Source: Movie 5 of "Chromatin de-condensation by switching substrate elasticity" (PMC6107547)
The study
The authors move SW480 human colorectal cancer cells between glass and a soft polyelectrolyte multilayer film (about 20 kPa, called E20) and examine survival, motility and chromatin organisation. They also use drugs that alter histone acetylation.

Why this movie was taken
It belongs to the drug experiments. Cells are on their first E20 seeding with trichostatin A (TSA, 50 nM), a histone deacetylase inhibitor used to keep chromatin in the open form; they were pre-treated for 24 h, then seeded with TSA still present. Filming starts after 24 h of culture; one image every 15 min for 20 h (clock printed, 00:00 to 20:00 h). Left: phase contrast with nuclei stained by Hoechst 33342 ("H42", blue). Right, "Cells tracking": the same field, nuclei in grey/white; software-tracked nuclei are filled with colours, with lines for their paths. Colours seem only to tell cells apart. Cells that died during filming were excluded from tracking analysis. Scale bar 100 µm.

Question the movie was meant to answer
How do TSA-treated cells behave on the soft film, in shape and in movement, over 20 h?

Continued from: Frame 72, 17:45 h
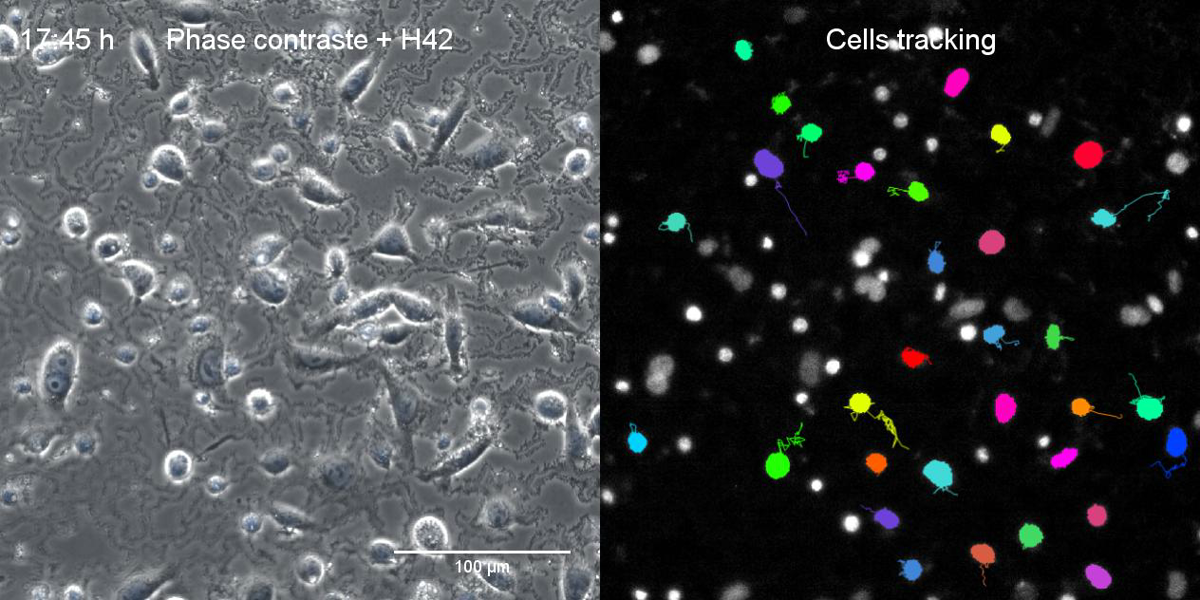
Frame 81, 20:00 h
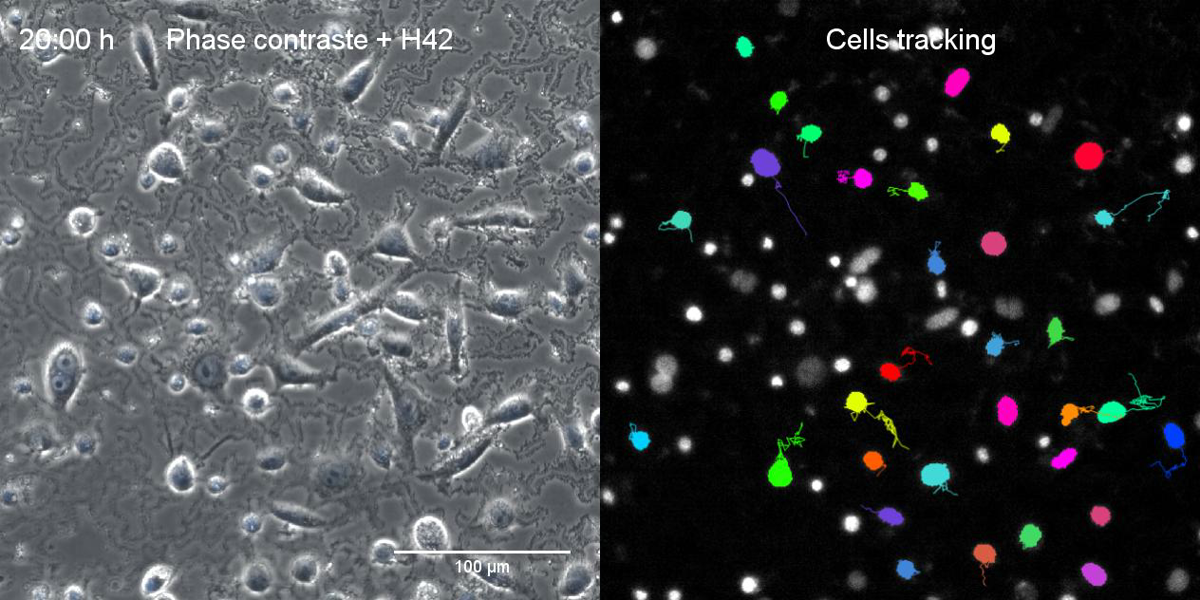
The population ends its 20 h still mostly reshaping in place, although several living cells travel in this interval. A round right-side cell flattens and tapers by 18:30, and its nucleus advances about 20 µm, mostly by 19:15. The untracked centre-right migrant gains another 14 µm as its body straightens into a spindle of about 85 µm; its nucleus now lies about 85 µm from where it started, the longest journey found here. A flat central cell stretches a long trailing process, carries its nucleus about 15 µm the other way, and draws the process in by 20:00. The upper right-edge spindle, in contrast, stops advancing.

Death continues too. A cell in the left row, beside the one that kept changing shape, loses its bright rim and its nucleus becomes small and bright within 15 min of 18:45, probably apoptosis. Ahead of the right-side migrant, the cell that had begun to bleb contracts and its nucleus becomes irregular, with a small bright fragment beside it from 18:30, clearest around 19:00; this probably reflects apoptotic fragmentation.

TSA-treated cells can therefore survive, polarise and divide on E20, but adhesion is unstable and sustained migration uncommon. Without untreated cells in this field, TSA's contribution cannot be read from it alone.

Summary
SW480 cells move by gripping the film through integrin adhesions, protruding, and pulling with actomyosin; that force also reaches the nucleus. At 00:00 h, round, weakly spread cells sit among polarised spindles and compact nuclei, many probably dead. Living cells then switch repeatedly between round and tapered forms, and their nuclei narrow or re-round with them. The longest spindle's nucleus slides along the cell axis until its rear contact releases (09:30–09:45 h); the body is round by 10:45 h, consistent with recoil. Some rounding is mitotic: one right-edge cell divides at 11:00 h, but one daughter probably dies near 16:45 h. Another cell separates its chromatin and pinches at 13:30 h, then is one cell outline again by 14:15 h. Other cells probably die by apoptosis (near 01:00, 09:00 and from 17:30 to 19:00 h). Sustained migration is rare, but one untracked spindle travels about 85 µm, mostly after 08:30 h. By 20:00 h the population is still mixed. The likeliest explanation is weak, reversible grip, but adhesions were not labelled.

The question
The movie answers partly. Its description is clear: TSA-treated cells on E20 are mixed in shape, and many alternate between round and spindle forms (00:00, 04:15, 08:30 h). Most reshape in place. At 20:00 h, 23 of 31 nuclei tracked from the start lie within 20 µm of where they began (median 12 µm, longest about 47 µm). Few cells keep a direction; even the upper right-edge spindle moves one way, then turns back after 11:30 h. The displayed tracks miss the most persistent migrant and keep one cell that dies late. This field has no untreated cells or acetylation readout. The paper's untreated first-E20 movie (Movie 2) differs sharply: nearly all cells stay round, one survivor is marked, and about 1% of nuclei ever move more than 10 µm, against about half here, dead nuclei included. That fits TSA helping cells survive, spread and move, but two fields cannot prove it or separate motility from survival.

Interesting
1. One metaphase plate persists for nearly two hours, then its furrow seems to regress. TSA is one candidate: at a higher dose it causes aneuploidy in other colon cancer cells (PMC4343280). Softness is another: few mitotic SW480 cells finish within 2.5 h on E20 (PMC3805547). The delay is fairly certain and a binucleate outcome likely, though daughters may overlap; another cell is binucleate throughout. Test: image H2B, tubulin and membrane markers with and without TSA, on glass and E20.

2. Nuclei lengthen and re-round with their cells. Open chromatin may make them easier to deform, but ordinary cytoskeletal coupling would look the same. The shape coupling is clear; a role for chromatin is a guess. Test: compare nuclear strain and stiffness with and without TSA, disrupt the LINC complex that ties nucleus to cytoskeleton, and stain acetylated histones.

3. Some nuclear displacement seems to be recoil, drift or dragging, so paths may overstate crawling. I am moderately confident, because one nucleus jumped about 17 µm as its cell shortened, and presumed dead nuclei shifted beside living cells. Test: combine paxillin imaging, traction microscopy and a death reporter.

